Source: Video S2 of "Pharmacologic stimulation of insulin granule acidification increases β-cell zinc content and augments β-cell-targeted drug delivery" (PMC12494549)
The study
The authors look for compounds that change the zinc content of insulin-producing pancreatic β-cells, study how β-cell zinc is controlled, and test whether this affects delivery of a zinc-binding drug to β-cells.

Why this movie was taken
It follows zinc over time in living cells given 10 µM GR-46611, a compound chosen from the chemical screen and known as a serotonin 5-HT1D receptor agonist. Video S1 is the matching vehicle (DMSO) control. The cells are dispersed islet cultures from Ins2-Cre ROSA mT/mG mice, plated on coated 384-well plates. β-cells express mEGFP (green); non-β-cells express mTomato (red). Blue is TSQ, a membrane-permeable dye that fluoresces when it binds zinc. Compound and TSQ were added together just before imaging began on an Operetta CLS. Single merged panel, monitored over 4 h, played at 1 frame per second; 47 frames, so probably about 5 min apart (inferred). No clock or scale bar is visible in the supplied frames.

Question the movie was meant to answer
Does the TSQ signal change over time in treated islet cells, and how do β-cells and non-β-cells compare?

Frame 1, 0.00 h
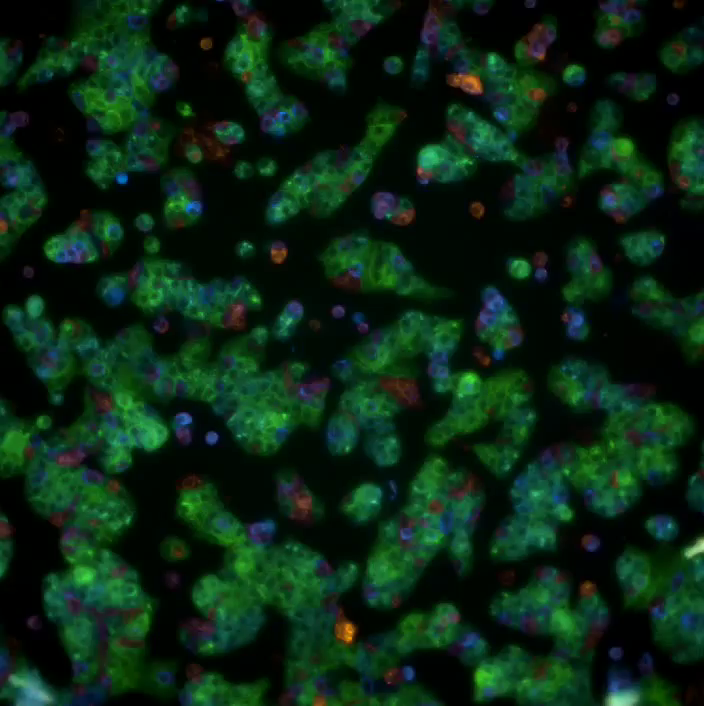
The β-cell is the main zinc store in this culture. From other work, ZnT8 pumps zinc into its secretory granules, where the metal packs insulin into hexamers, and exocytosis releases both. Cell zinc therefore reflects uptake, granule loading, buffering by proteins and secretion. GR-46611 is added to see whether that balance shifts. 5-HT1D receptors usually couple to Gi and lower cAMP, which could restrain secretion, but whether the compound acts that way here is unknown.

The islet cells have settled into compact, multicellular islands, with a few rounded cells left single. mEGFP outlines tightly apposed β-cells, which form most of each island. mTomato-positive non-β-cells, probably α-, δ-, endothelial or stromal cells, are scattered among them and at the edges.

TSQ already reports accessible zinc, unevenly: many β-cells carry a modest signal, sometimes patchy within the cell, while neighbours carry little. Several mTomato cells and single round cells are at least as bright, so zinc signal is not exclusive to β-cells at the start. Some bright round cells may be stressed or dying, releasing zinc from proteins. Because dye and compound went in together, this is an early loading state, and any later rise could include continuing TSQ entry; the DMSO movie must separate these.

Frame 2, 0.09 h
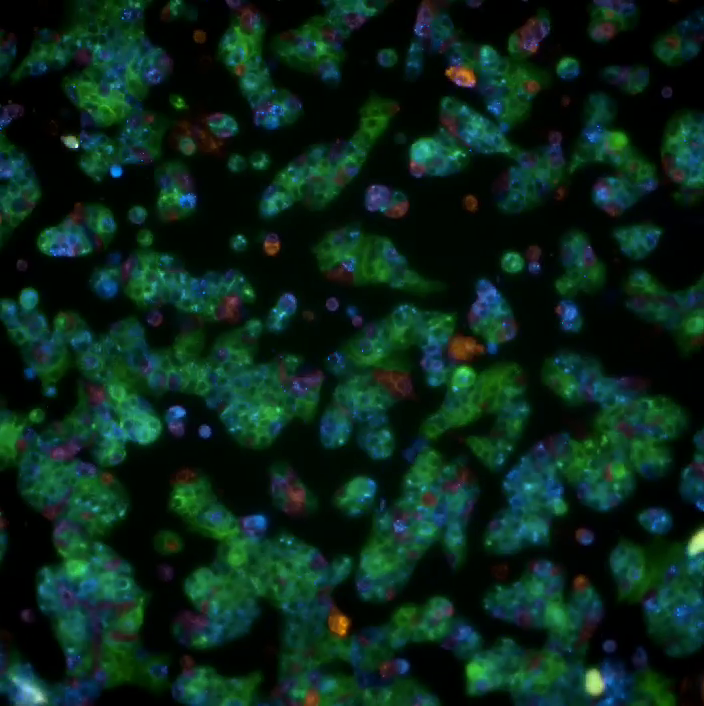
TSQ is reaching zinc-rich compartments inside the cells: within about five minutes, the mEGFP β-cells gain roughly a third more signal and many now carry bright puncta where it had been more diffuse. The rise is spread across most islands but remains uneven, with some β-cell groups becoming distinctly zinc-bright while neighbours stay mostly mEGFP. Zinc-loaded insulin granules are the likely source, though single granules are too small to resolve here, so each spot is probably a granule cluster or a larger zinc-holding body such as a lysosome. Slightly sharper focus may also make the puncta clearer.

Some mTomato cells and cells within mixed clusters show puncta too, while other mTomato cells change little, so the gain is not β-cell-specific. A large mTomato body with a small lobe, almost free of TSQ signal, now lies between two islands where only a small fragment was before; it probably settled out of the medium after dosing.

This speed is too fast for newly made transporters or insulin to be a likely cause. Continuing dye entry is the simplest explanation, and the matched DMSO movie makes the same early jump, so GR-46611 is not needed for it.

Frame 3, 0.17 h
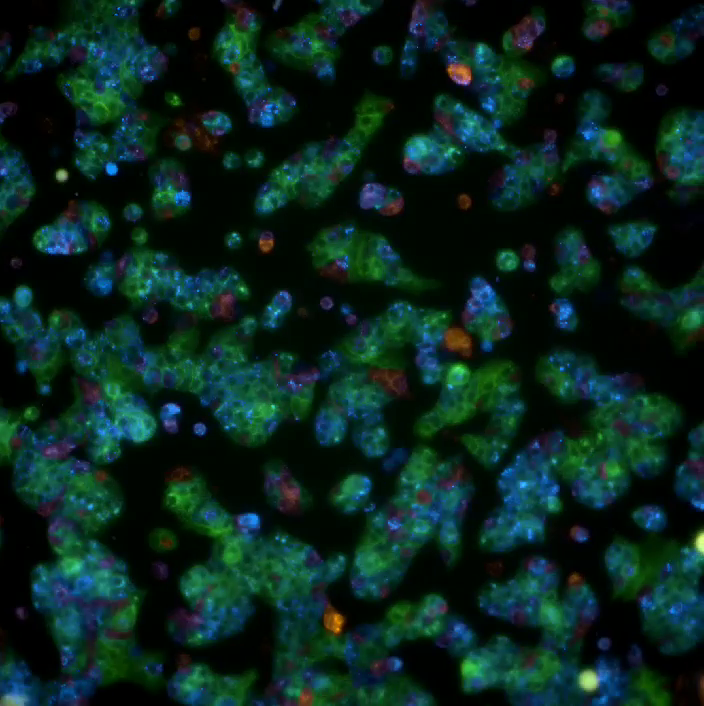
Β-cells continue to gain TSQ-accessible zinc signal, but the gain depends strongly on the cell. In one large island, cells that were moderately labelled are now strongly zinc-bright, with both a broader cytoplasmic signal and more puncta. Cells in a nearby mEGFP-rich island remain low. Because the broad signal rises too, sharper focus alone is unlikely to explain the increase.

Neighbouring islands share the same medium, so unequal dye supply is a weaker explanation for this contrast, though TSQ may penetrate thick islands unevenly. β-cells probably differ in their granule zinc stores; low-signal cells could be less granulated or less mature. Strong mEGFP may also mask some TSQ in the merge.

Some mTomato cells carry puncta, while others remain almost free of TSQ signal, so non-β-cells also vary. The islands keep their shape and cell contacts, with no sign of widespread acute toxicity. Continued dye loading still fits this steady rise, so a GR-46611 effect cannot yet be separated from it.

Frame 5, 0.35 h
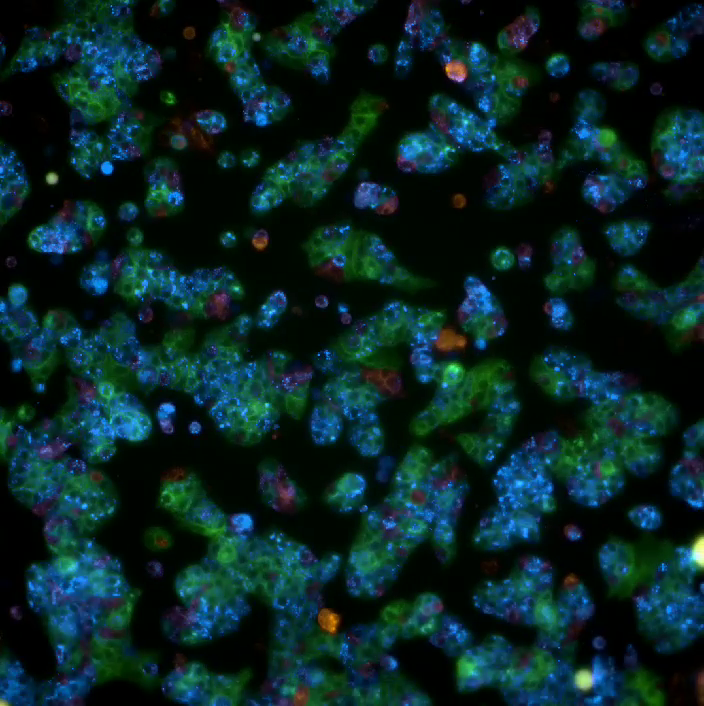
Β-cells across nearly all islands are now accumulating TSQ–zinc signal in discrete cytoplasmic bodies. Puncta brighten modestly at first, then become clearly more numerous and intense by 0.35 h, while round nuclear areas stay comparatively dark. This pattern points to zinc held in vesicles, probably clustered insulin granules with some lysosomes, and a dye that only lights up the whole cytoplasm should not produce it.

The mEGFP-rich island that I called low now shows puncta in many of its cells, so its weak signal was partly slow loading and not simply a lack of zinc. The strongest island still leads, and one elongated mEGFP strand remains largely dim, so real differences in zinc stores probably persist.

Many mTomato cells have also gained puncta and, on average, have risen by about as large a factor as the β-cells. α-cells are plausible members of this group, because they too express the granule zinc transporter ZnT8 (PMC4571871). Two mTomato bodies behave differently: an elongated bright cell has drawn itself nearly round while TSQ signal builds along one side, whereas the lobed body that appeared at 0.09 h stays almost free of it.

The signal has not plateaued by about 20 minutes; continued TSQ entry could explain that, and DMSO-treated cells are still rising at this time too.

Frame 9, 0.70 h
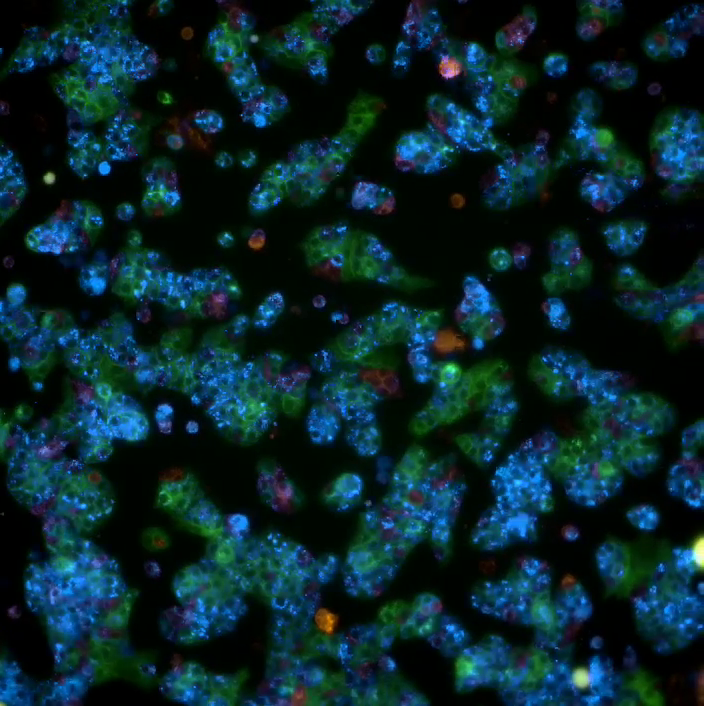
Β-cells are still gaining TSQ-accessible zinc at about 40 minutes, and those that were already rich are pulling further ahead. Little changes at first; by 0.61-0.70 h, the puncta in the brightest island are larger and crowded, and one group of its cells has filled into an almost continuous zinc-bright patch. Densely packed granules or lysosomes could merge optically this way. Alternatively, zinc may be spreading into the cytosol of those cells, where, from other work, TSQ can also bind zinc held on proteins; display saturation prevents a choice.

The elongated mEGFP strand beside it stays mostly dim, strengthening the case for real differences in zinc stores or handling. Many mTomato cells keep gaining signal as well. The elongated mTomato cell has become a sphere and carries clear TSQ signal, while the separate lobed body between the islands still carries almost none.

Islands remain intact. TSQ is small and permeant, but the rise is equally prolonged in the matched DMSO movie: each field has covered about 60% of its eventual gain by now. Slow dye partitioning and basal zinc handling are therefore enough to explain the time course, without a response to GR-46611.

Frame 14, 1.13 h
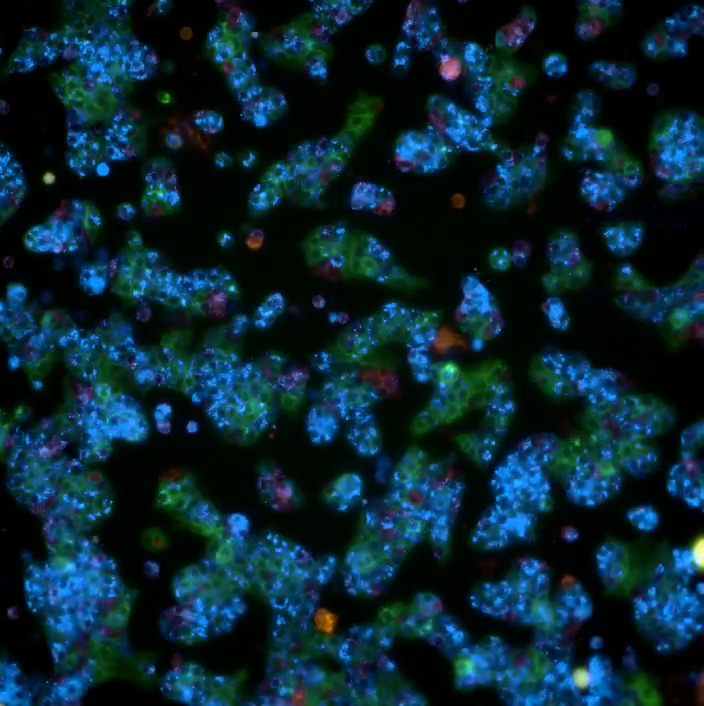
The β-cells keep building TSQ-accessible zinc past one hour, slowly and without a visible step or plateau. The gain is now clearest in moderately labelled islands, where puncta become brighter and coarser and begin to merge around nuclei that stay dark. That keeps the signal mainly vesicular and argues against a general flood of zinc into cytosol and nucleus. Coarser spots could be granules gathering, zinc-loaded lysosomes enlarging, or simply brighter clusters blurring together. The richest island is near display saturation, so its apparent slowing need not mean its stores are full.

The core of the elongated mEGFP strand remains dim after another 25 minutes in the same medium, although cells along its edges and limb carry puncta, so low accessible zinc looks increasingly like a property of those core cells. mEGFP has faded by about a fifth since the start where TSQ is low, probably by bleaching and equally in DMSO. This makes TSQ look more dominant in the merge than its own rise warrants.

The rounded mTomato cell smooths into a uniform sphere and its TSQ signal keeps rising, consistent with a cell that has detached or is dying, but this is one cell; the islands stay intact.

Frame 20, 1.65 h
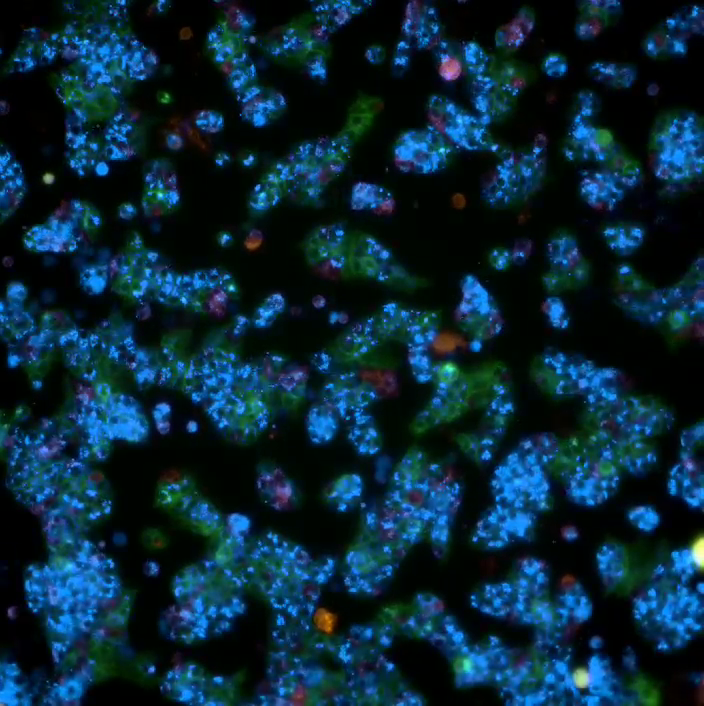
The β-cells are concentrating TSQ-accessible zinc into fewer-looking, coarser bodies, and the gain remains gradual through about 100 minutes. In moderately labelled islands, puncta brighten and join into clumps around nuclei that stay dark. The zinc-reporting signal therefore stays mainly in vesicles, with no sign of a general cytosolic flood.

Granules may be clustering, or zinc may be collecting in lysosomes. Small puncta also join into clumps in the matched DMSO movie, so the gathering does not require GR-46611; it may follow from culture, TSQ loading or imaging. Brighter neighbouring spots could also simply blur together, and the richest island is too close to display saturation to judge.

The mEGFP strand now divides more clearly: β-cells along its limb and along one flank of its body carry bright puncta, while the cells of its core stay dim. Zinc handling thus probably differs even among connected β-cells. Many mTomato cells, both alone and inside islands, brighten as well, so the gain is shared across islet cell types; loose mTomato bodies with almost no TSQ signal are the exception. The islands remain intact.

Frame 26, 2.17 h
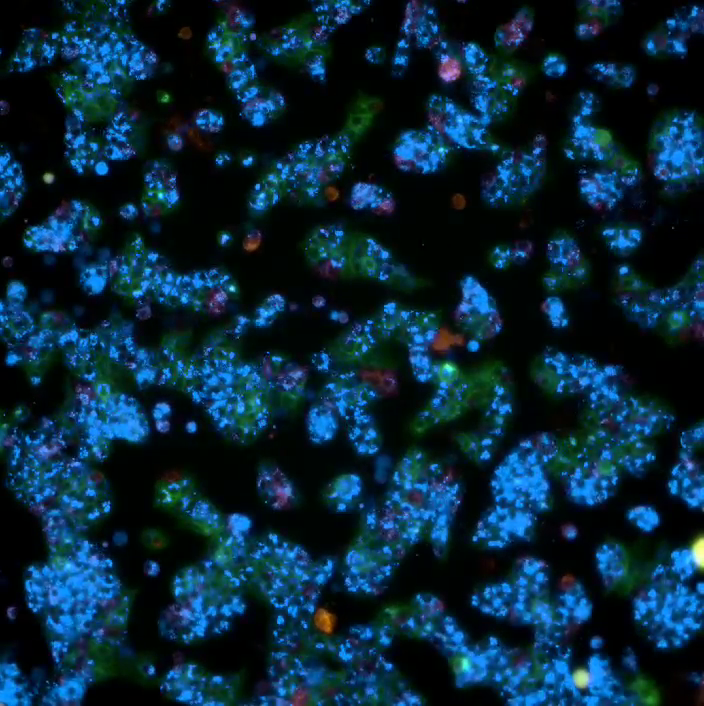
The β-cells are still consolidating TSQ-accessible zinc into coarse perinuclear bodies, but the change is now small: over half an hour, their signal rises by only about 6%, and the clumps in moderately labelled islands become slightly tighter and better separated, without a sudden step. Nuclei stay comparatively dark, so the zinc remains mainly vesicular past two hours. A slowing rise would fit dye and accessible zinc nearing a steady state, and DMSO-treated cells slow on the same schedule; display saturation in the richest islands could hide further gain.

The core of the mEGFP strand stays dim between its punctate limb and a flank that is now punctate too. That persistence makes slow TSQ penetration a weak explanation and favours cells with smaller zinc stores or different zinc handling.

Many mTomato cells still gain signal, some as compact puncta beside the nucleus. The mTomato body between the islands changes from a compact oval to a more lobed outline without gaining obvious signal, so it is probably blebbing or shifting. A rounded mTomato body appears beside an island at 1.91 h, probably a loose cell or debris drifting in. The islands keep their contacts, so there is no visible widespread toxicity.

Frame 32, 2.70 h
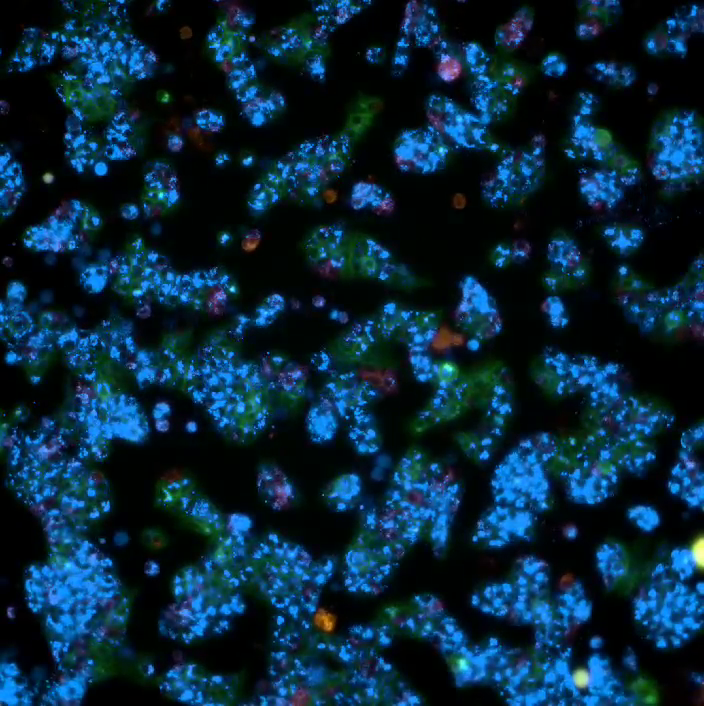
The β-cells have largely settled into a plateau: over this half hour their TSQ-accessible zinc rises by only about 3% and neither spreads nor drains away. Puncta in moderately labelled islands keep their size and brightness, with no step, and the nuclei beside them stay dark, so the zinc is still held mainly in vesicles. This supports the slowing suggested at 2.17 h, although the richest islands are too close to display saturation to show further gain.

A steady level means that dye binding, zinc uptake, vesicle loading and secretion are roughly balanced. It gives no sign of mass granule discharge, which should dim the puncta, but slow secretion offset by refilling would look the same.

The core of the mEGFP strand remains dim beside its punctate limb and flank. Most mTomato cells have levelled off along with the β-cells, at a comparable signal, so the differences between cells have become stable. The islands keep their shape and contacts. DMSO-treated cells level off over the same period, at a somewhat lower signal. The treated field was already brighter in its first frame by nearly the same factor, so one field of each cannot show that GR-46611 raised the plateau.

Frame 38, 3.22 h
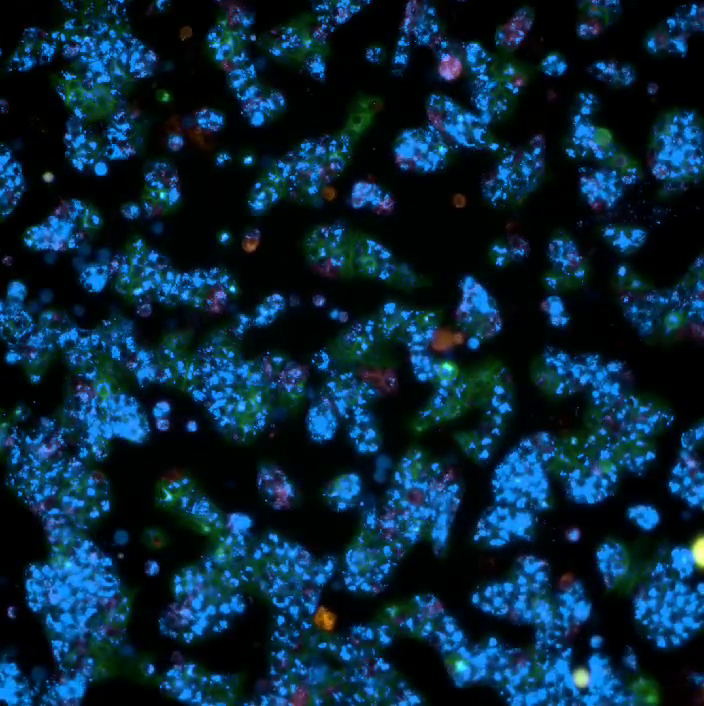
The β-cells hold their plateau past three hours. TSQ-accessible zinc stays in the same coarse bodies around dark nuclei. At most, some clumps in the moderately labelled islands become slightly more compact and better separated, which could be slow vesicle clustering or a small focus change. The clumps largely keep their places within each cell, so the zinc compartments are probably long-lived; turnover of individual granules inside them would be invisible here. Zinc neither drains from the cells nor floods their nuclei, so sustained net loss or widespread membrane failure is unlikely, though display saturation still hides changes in the richest islands.

The core of the mEGFP strand remains dim, while its flank and limb keep their puncta. Most mTomato cells hold the TSQ signal they have gained, apart from the loose bodies that never gained any. The lobed mTomato body beside a zinc-bright island is one of these: its main part rounds a little, and the lobe it has carried since early in the recording becomes a more distinct round knob by 3.22 h, so it is probably blebbing or retracting. It gains no obvious zinc signal, and the neighbouring islands remain intact.

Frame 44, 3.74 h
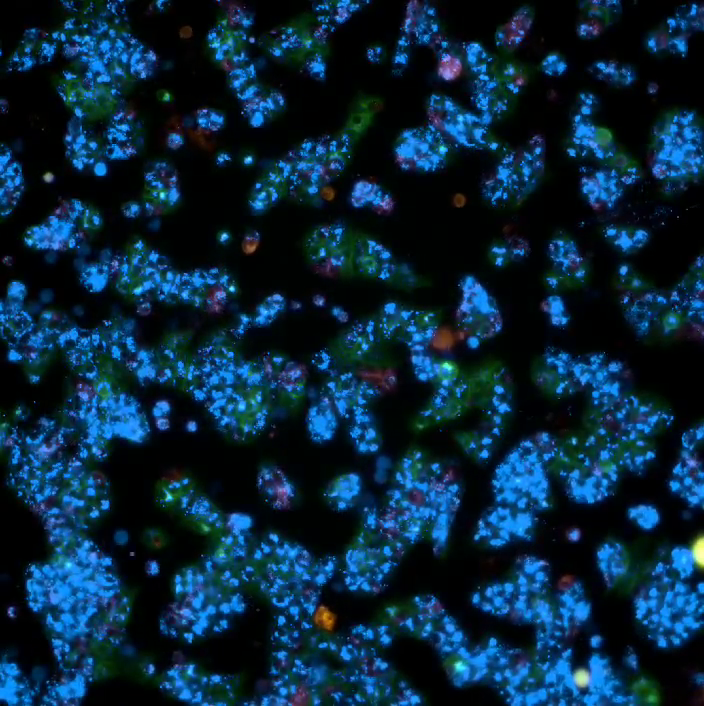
The β-cells show no clear net change in TSQ-accessible zinc as the recording nears four hours. The same coarse bodies stay around dark nuclei, and a little more crispness in some clumps is too small to separate from focus. The plateau has now lasted about an hour and a half, so the gradual early rise has given way to a maintained state, with no visible late wave of discharge. Display saturation still hides any change in the richest islands, and slow granule turnover would not show.

The core of the mEGFP strand stays dim beside its punctate limb and flank, so those cells' low accessible zinc is stable over hours. Most mTomato cells keep their signal too. The lobe of the mTomato body beside the zinc-bright island shrinks and draws away, so that by 3.74 h only a faint bridge or a dark gap separates them; it is probably a bleb being pinched off, which leaves the fate of the body open. Another mTomato cell, wedged among islands, becomes slightly more elongated, probably through adhesion or motility, and holds a small group of zinc-bright puncta beside its nucleus.

The islands stay intact. This movie shows a vesicular zinc signal that rises and then holds in β-cells and in many non-β-cells.

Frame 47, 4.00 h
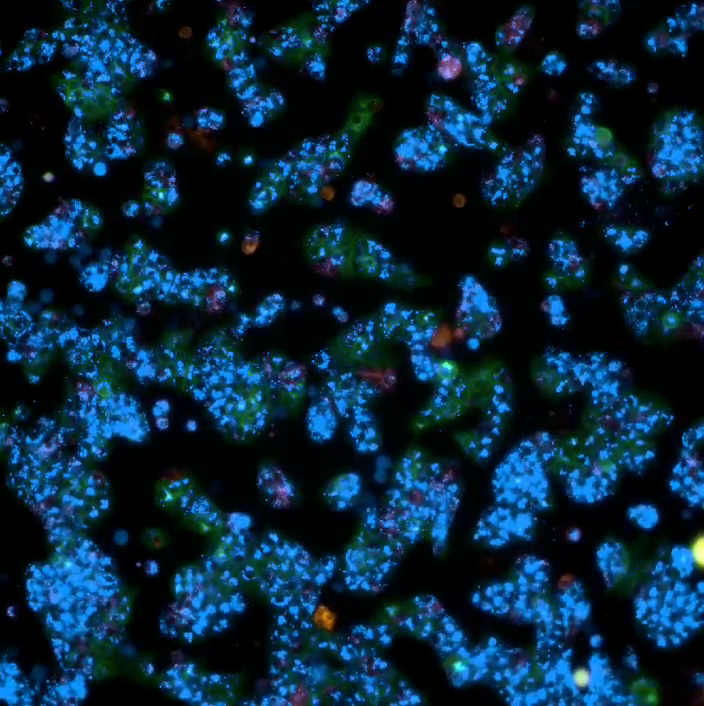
The β-cells end the recording at the same plateau: their TSQ-accessible zinc stays in the same coarse bodies around dark nuclei, with no late rise, discharge or flood into the cytosol. Vesicular stores therefore look stable on the scale of an hour or more, although balanced secretion and refilling would look the same, and display saturation hides change in the richest islands. The core of the mEGFP strand is still dim beside its punctate limb and flank, so those cells' low accessible zinc lasts to the end.

The only clear change is in the mTomato body beside the zinc-bright island. It becomes more angular, and its former lobe now lies apart from it, without obvious zinc gain in the body. This looks like a bleb that has pinched off or a fragment that has come away, and the fate of the body is unresolved.

Islands remain intact after four hours. Both β-cells and mTomato non-β-cells end at roughly three times their starting TSQ signal, with wide variation inside each group, so a simple β-cell bias is not supported. DMSO-treated cells follow almost the same course, so the rise itself cannot be credited to GR-46611.

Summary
Β-cells concentrate zinc in insulin granules, and, from other work, ZnT8 loads it and exocytosis releases it. TSQ reports the zinc it can reach, so its signal combines dye entry with zinc uptake, storage, redistribution and loss. At 0.00 h the mEGFP β-cells carried modest, uneven signal. Puncta appeared within about 5 minutes and were widespread by 0.35 h, pointing to vesicular zinc. Through 1.65 h the puncta brightened and joined into clumps around comparatively dark nuclei, with no sudden step. About half of the gain came in the first half hour and about 95% by 2.2 h; the signal was nearly flat from 2.70 to 4.00 h, though display saturation could hide further gain in the richest islands. Most islands kept their shape and contacts, so there was no sign of widespread death or mass zinc discharge. The coarse bodies could be clustered granules, zinc-loaded lysosomes or both. mEGFP and mTomato faded, probably partly from bleaching, which makes the zinc signal look more dominant in the merge.

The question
TSQ signal clearly rises in treated islet cells: compare 0.00, 0.35 and 1.65 h, then the near-plateau at 2.70 and 4.00 h. β-cells and mTomato non-β-cells both rise about threefold, with wide variation in each group: many mTomato cells, including isolated ones, fill with signal, loose mTomato bodies stay almost free of it, and some β-cells stay dim. α-cells may contribute, since they also express ZnT8 (PMC4571871). Saturation, overlap in thick islands and the merge make this comparison rough. The matched DMSO movie rises about 2.6-fold across the cell area, against 2.8-fold here, on nearly the same schedule, and its puncta also join into clumps. The treated field ends about 1.3 times brighter in β-cells, but it began brighter by almost the same factor. So dye loading and basal zinc handling explain most of the time course; any added effect of GR-46611, or a role for 5-HT1D, needs measurements across many wells.

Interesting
First, patches of mEGFP β-cells, such as the core of one strand, stay zinc-poor beside punctate neighbours through 4.00 h, and similar patches persist in DMSO. They may be immature, dedifferentiated or degranulated. The difference is fairly certain, its cause is not; staining the same cells for insulin, ZnT8 and MAFA would test it.

Second, fine puncta join into fewer, coarser perinuclear bodies, mostly between 0.35 and 1.13 h. The same happens in DMSO, so granule clustering, lysosomal delivery or TSQ itself are better candidates than the drug. In the paper's movie with GR-46611 plus bafilomycin A1, the TSQ signal rises at first and then falls almost back to its start, which suggests that keeping this signal depends on acidic compartments; granules and lysosomes are both acidic, so LAMP1 and insulin-granule markers are still needed to separate them.

Third, a few mTomato bodies remodel: an elongated cell rounds up by 0.70 h and fills with TSQ signal, while another body, which appears at 0.09 h already lobed and stays zinc-poor, separates from its lobe by 4.00 h. Detachment, blebbing or death are possible. The shape changes are clear, their link to treatment is weak. Viability and caspase dyes with cell-type markers would resolve their fate.

